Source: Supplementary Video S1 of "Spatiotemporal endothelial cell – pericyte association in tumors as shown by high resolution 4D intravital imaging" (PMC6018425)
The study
The authors make and test transgenic mice with fluorescent endothelial cells and pericytes, and image tumours implanted in a dorsal skinfold window chamber in living, anaesthetised mice by confocal microscopy.

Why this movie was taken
It is part of the basic description of where the labels appear in one of the lines. The host is a ROSA-mTmG reporter mouse carrying a B16BL6 melanoma. In this line cells carry membrane-localised tdTomato (red) unless Cre recombinase switches them to membrane eGFP; only the red channel is shown. The tumour came from a wild-type animal, so any fluorescent cell belongs to the host. The 22 frames are successive planes of a Z-stack, not a time-lapse of one plane: changes between frames mainly reflect depth, although the tissue is alive and each plane is recorded at a different moment. Single panel, played at 3 frames per second; Z-step and acquisition time per plane are not given. Scale bar 100 µm.

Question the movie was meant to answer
Which structures and cells in the tumour carry the red membrane label, and where are they located through the depth of the tissue?

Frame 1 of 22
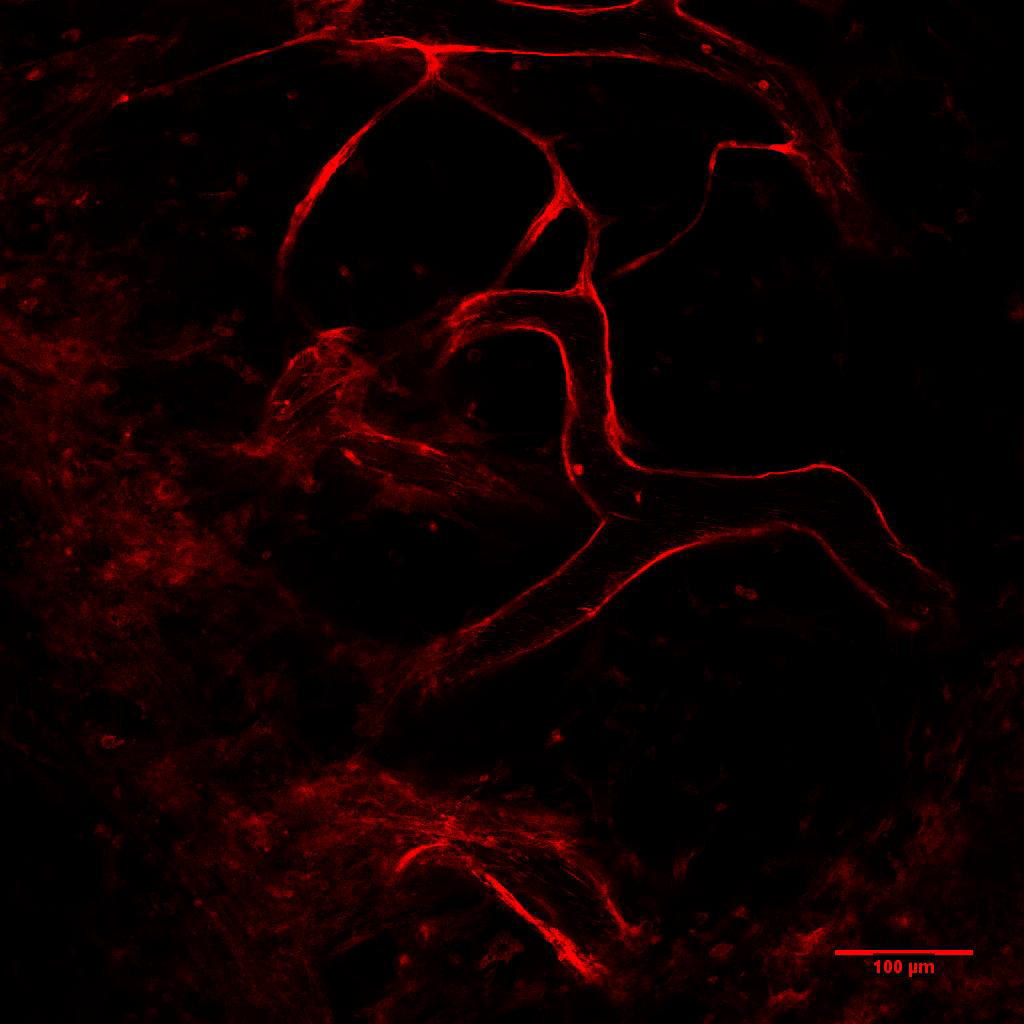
A melanoma is being fed here by blood vessels built from its host's cells. The host's cells carry tdTomato in their membranes while the B16BL6 cells carry none, so the label separates recruited host tissue from tumour. The dark territories between vessels are therefore probably packed with melanoma cells rather than empty, though unlabelled matrix would look the same. Endothelial cells line each vessel and pericytes wrap it from outside; without Cre both keep tdTomato, so this channel alone cannot tell them apart. Stepping through depth will show which host structures carry the label and how they connect.

In this plane, a branching vessel roughly 30–45 µm across is cut lengthwise, its two walls appearing as sharp lines around a dark lumen. A dark lumen need not be empty: in mTmG blood, leukocytes and platelets are strongly labelled but red cells almost not at all [PMC8037568], so red cells and plasma would both stay dark. Such calibre, far above a normal capillary's 5–10 µm, fits the enlarged vessels known from tumours. Much thinner branches join it to neighbouring vessels; they may be narrow capillaries, sprouts or regressing segments. Where the plane grazes a wall, fine lengthwise streaks probably mark cell borders or mural cell processes. A small rounded cell sits against the inner wall and two more lie in the upper vessel, possibly leukocytes. Scattered host cells lie between vessels, and a hazy meshwork at the flanks is probably fibroblast-rich stroma with immune cells.

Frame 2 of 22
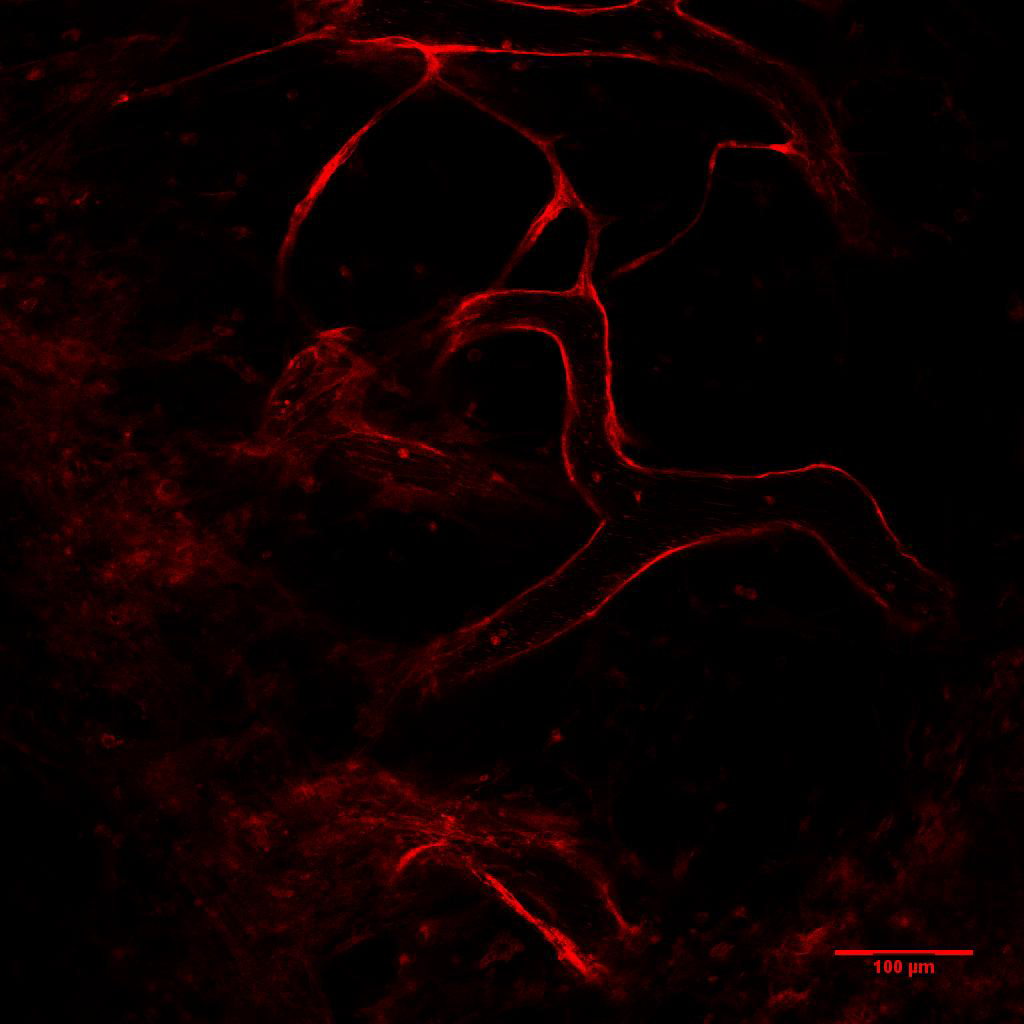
The vessels are probably carrying blood, because the host cells inside them change between these two planes while similar-sized cells outside do not. The rounded cell beside the main vessel's inner wall is no longer there. Others now lie near the branch point, along both arms and in the upper vessel, including a small cluster in the lower-left arm. Scattered cells between the vessels remain in place, and the walls barely shift, so the depth step is small and is unlikely to explain the turnover alone.

At roughly 7 µm across, these cells are probably tdTomato-positive leukocytes. Those caught as round outlines may be rolling or drifting slowly near the wall, but two planes cannot track an individual cell or give its speed. One small body at the branch point persists, perhaps an adherent cell or a piece of wall. Some short streaks I assigned to the wall could instead be blood cells smeared by flow during the scan.

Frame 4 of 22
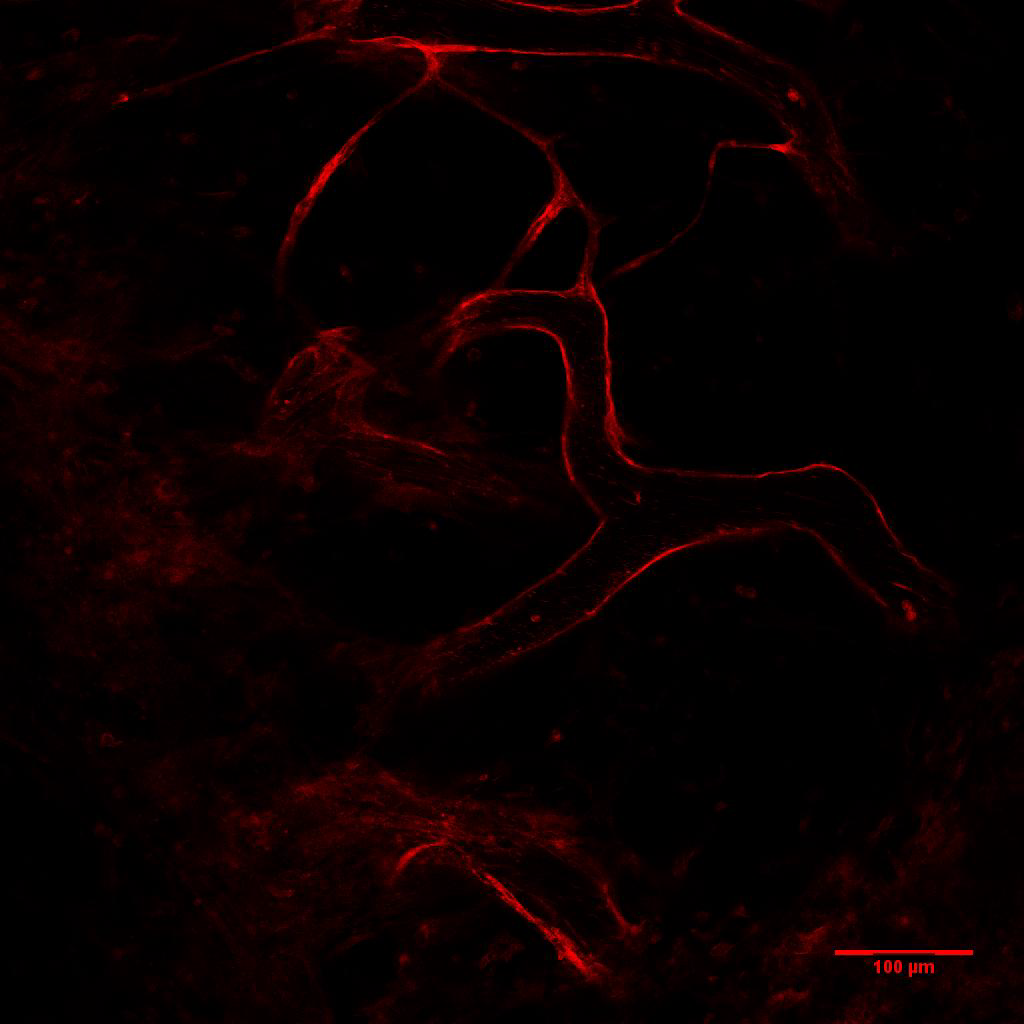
Blood cells keep passing through the main vessel, which strengthens the case that it is perfused. The rounded cells seen in both arms and at the branch point are gone by the next plane, leaving the lumen nearly clear. In this plane a new one lies in the lower-left arm, a bright cluster sits at the far end of the right arm, and another cell is in the upper vessel. Meanwhile the walls and several scattered cells between the vessels hold position. The small body at the branch point also stays, so it is probably an arrested leukocyte or part of the wall rather than a passing cell.

The streaked band left of the main vessel also lost a rounded cell after one plane. It is therefore probably another perfused vessel grazed along its wall, rather than stroma alone.

Label in the stroma fades gradually while its pattern stays the same, which fits a change in depth, or bleaching, better than cells leaving.

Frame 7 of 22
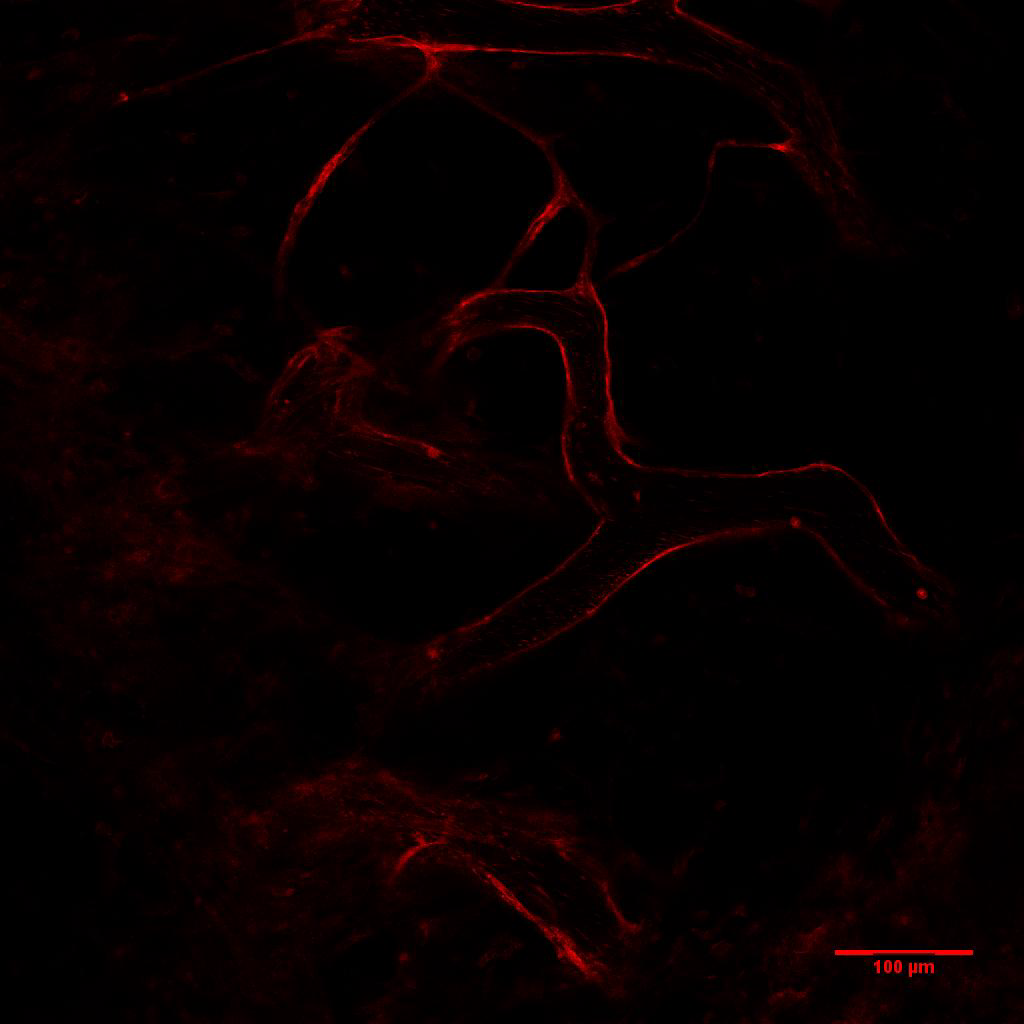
Labelled blood cells keep passing through several vessels of the tumour, while the vessel architecture holds still. In the main vessel, groups of rounded cells gather around the branch point and then thin out. In this plane, others sit against the right arm's inner wall, near that arm's far end and at the outer end of the lower-left arm. The streaked band to the left gains a cell, loses it, then shows one at almost the same spot, more likely two cells in succession than one resting cell. A rounded cell also comes and goes between the streaked walls of the lowest structure, so that is probably another perfused vessel.

The small body at the branch point persists, favouring an arrested cell or part of the wall. The narrow branches show no such passing cells, so their perfusion remains unresolved.

Fixed host tissue has now lost about half its label since the first plane, yet blood cells arriving during these planes can be nearly as bright as those seen at the start. Freshly delivered cells have not been exposed to the laser, so bleaching of the stationary cells explains most of the general fading, with a smaller part possibly due to depth.

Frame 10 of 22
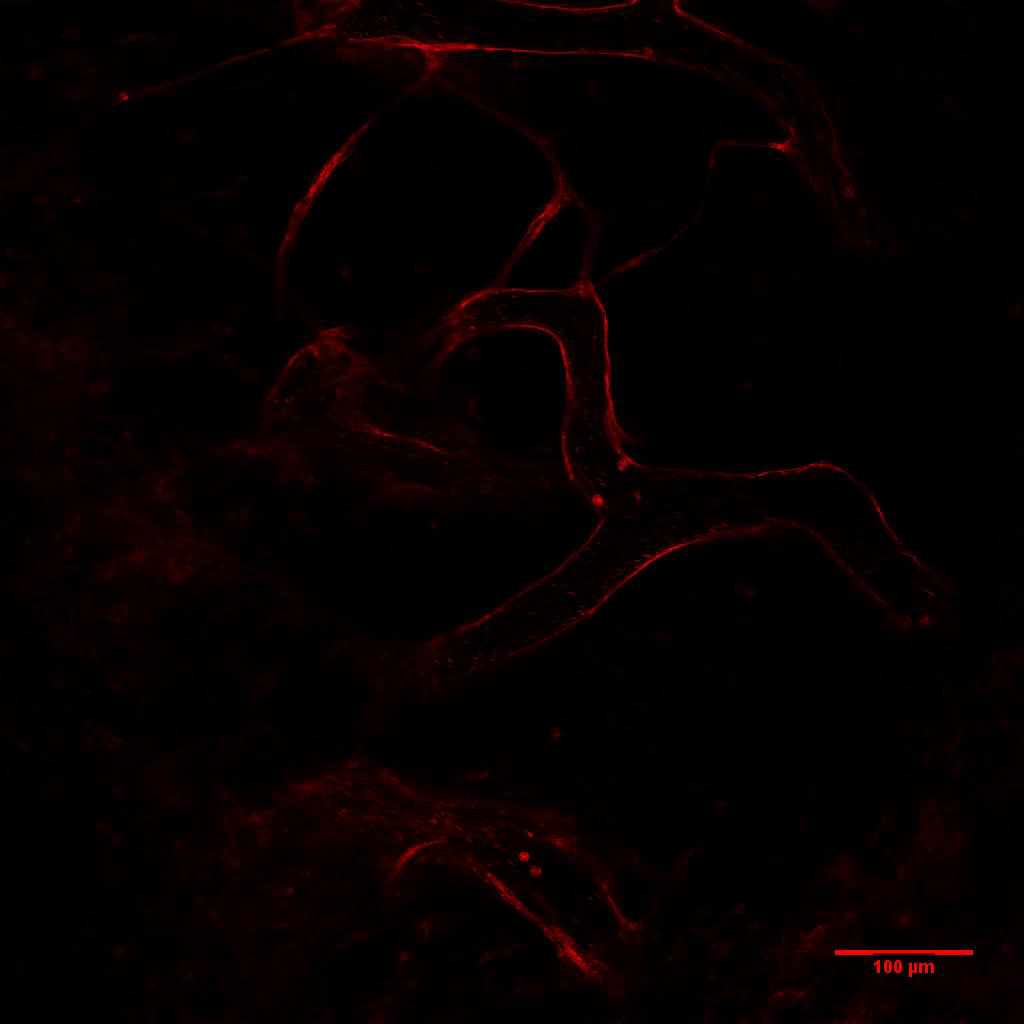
One blood cell is probably being held in the lowest vessel rather than passing straight through. A rounded cell keeps the same spot to within about 2 µm in three successive planes and is joined in this one by a brighter second cell. The first dims by about a third over the three planes, as a stationary cell bleached by repeated scanning would; replacement by fresh cells should have restored its brightness. A leukocyte held by adhesion, or moving very slowly, fits best. It lies more than 20 µm inside the vessel's nearer side wall, so if it is adhering it is probably to the roof or floor of the vessel, which this plane grazes.

Turnover stays quick elsewhere. In the left vessel two cells appear and are gone by the next plane, and at the main branch point one cell is replaced by two, each beside a wall. The far end of the right arm repeatedly holds cells, perhaps because they slow there.

Specks much smaller than these cells reshuffle at every plane within the lower-left arm. Many are probably moving platelets, which carry bright tdTomato in this reporter [PMC8037568], rather than the fixed wall texture.

The walls and narrow branches keep their form, and those branches still show no passing cells.

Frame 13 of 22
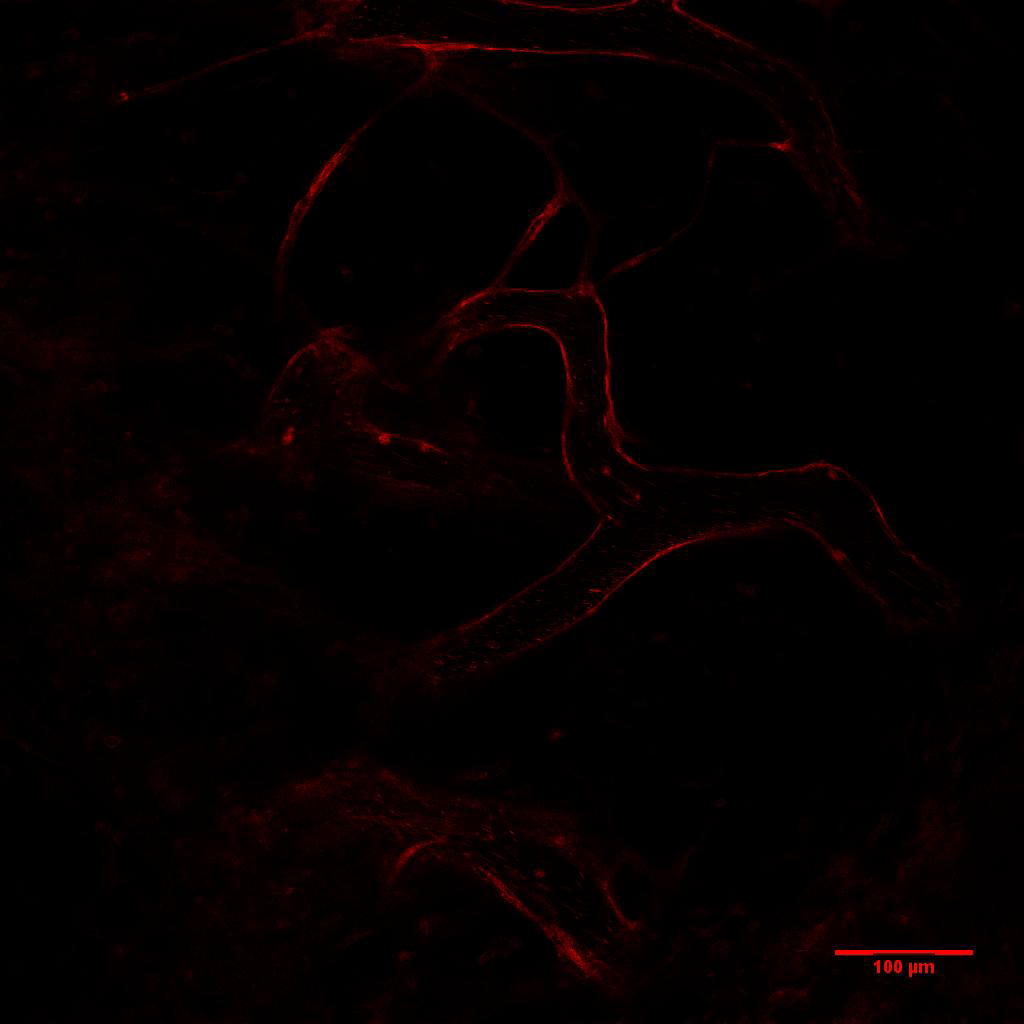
The lowest vessel gives firmer evidence of a leukocyte held inside it. The cell already lingering there keeps its place through all three new planes, making six in a row within about 3 µm, and it grows steadily dimmer. Its brighter companion has gone by the next plane, and two other cells appear about 25–35 µm away and vanish again. So one cell rests while its neighbours travel past, which adhesion or very slow crawling explains more simply than stagnant blood. Its fading without recovery argues against fresh cells taking turns at the same spot.

Elsewhere blood cells still turn over. The pair at the main branch point leaves within one plane, while the small body nearby persists. The left vessel goes from no clear cells, through two faint ring outlines, to three bright cells in this plane, two of them along its wall, so traffic there arrives in bursts.

In the lower-left arm, short streaks change position each plane and are probably blood cells or platelets smeared by faster flow, while round outlines mark slower ones. The vessel walls and the narrow branches are unchanged.

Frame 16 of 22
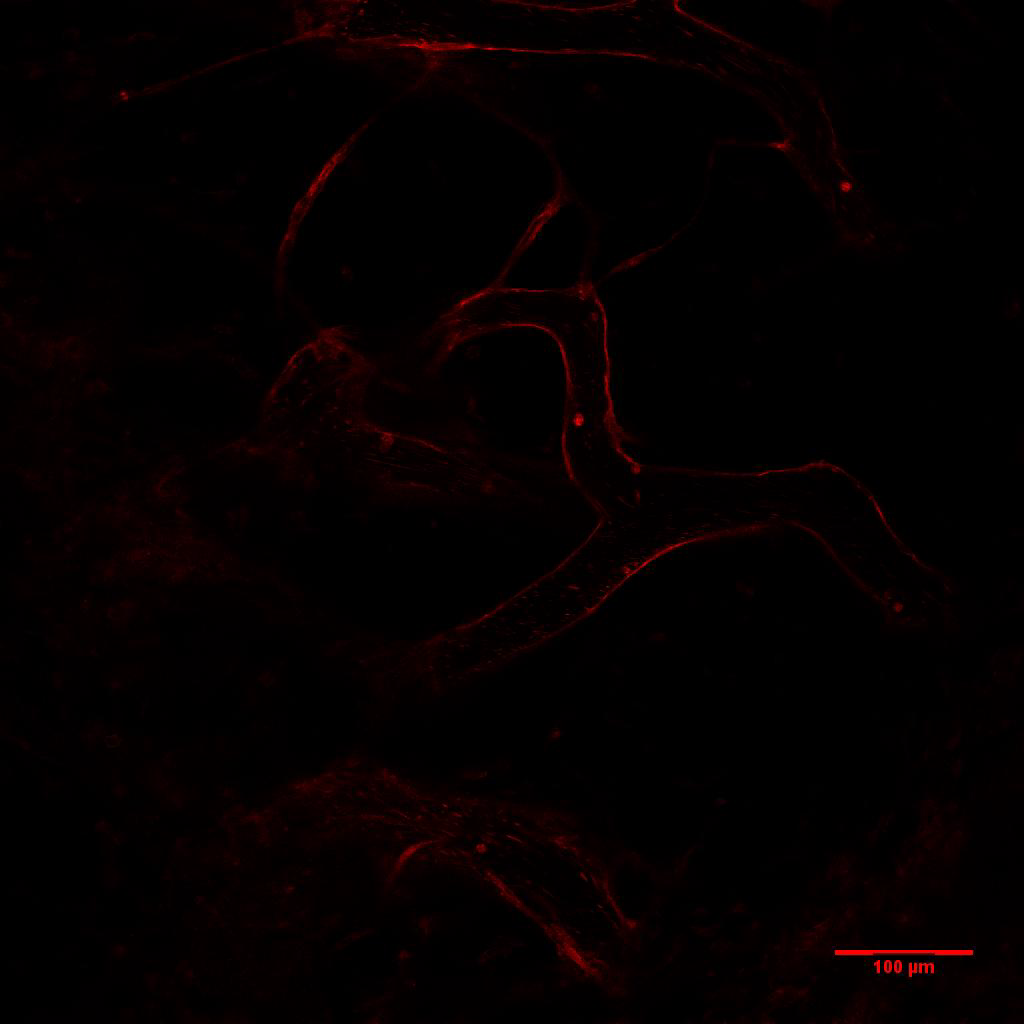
Leukocytes now linger at more than one site in this tumour's vessels, which fits local adhesion to endothelium. In the left vessel, one of the two cells along the wall stays through all four planes, shifting only about 3 µm along it, while its neighbours are replaced each time by a tight pair, then two separate cells, then none that are clear. It dims as it stays, probably because a resting cell bleaches under repeated scanning. In the lowest vessel the long-lingering cell is faint in the next plane and then gone. A much brighter cell holds a site about 45 µm away for three planes; both are visible together at first, so this is a second cell and not the first one relocated.

Most other traffic stays quick: new cells lie in the main vessel's stem, beside its branch-point wall and in the upper vessel.

Fixed tissue has fallen to about a quarter of its first brightness while arriving blood cells are still almost as bright as at the start, so bleaching dominates the fading. Depth adds to it locally: one narrow branch has lost nearly nine-tenths of its label while a neighbouring one keeps about half, and the left vessel's curved wall becomes clearer. The narrow branches still reveal no passing cells.

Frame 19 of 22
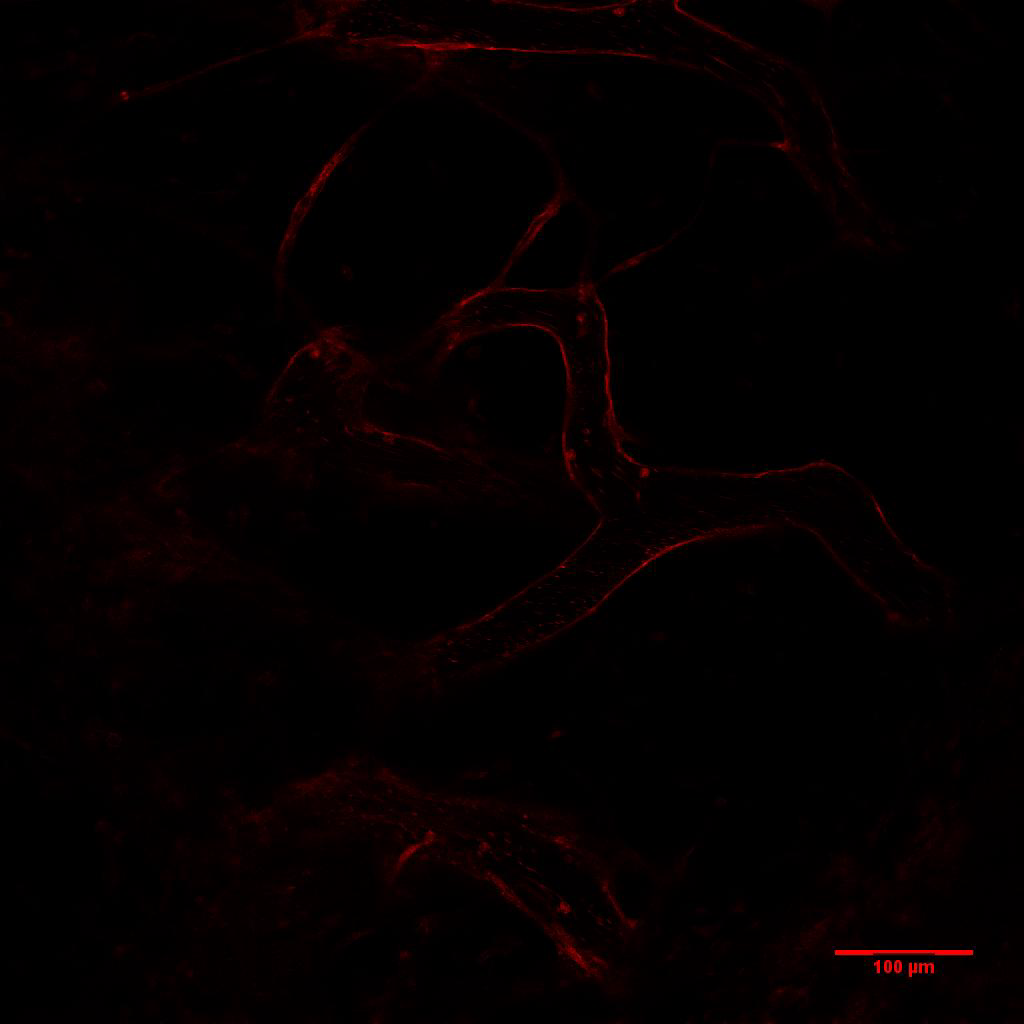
Leukocyte retention now looks like a recurring feature of several vessels, while most blood moves on quickly. In the lowest vessel, the cell left in the last plane keeps its place through all four planes, drifting about 3 µm and dimming, though smaller bodies crowd it by the end. From the second plane a labelled body also sits at the end of a curved wall segment about 40 µm away, and stays; it may be another held cell, although wall coming into focus cannot be excluded. An elongated neighbour is gone after one plane.

The left vessel's resting cell is still against its wall in every plane, dimmer each time, which favours one held cell over a succession of fresh ones. In the upper vessel, several cells appear along the far wall together, and one of them holds its place to within about 3 µm for three planes while the others leave. At the far end of the right arm, a cell or successive cells occupy one spot for three planes and only a dim patch near the wall remains in this one.

Cells in the main stem leave within one plane; another sits at the branch point's inner corner for only one, showing that wall contact can be brief. The small body nearby persists, and the narrow branches still show no passing cells.

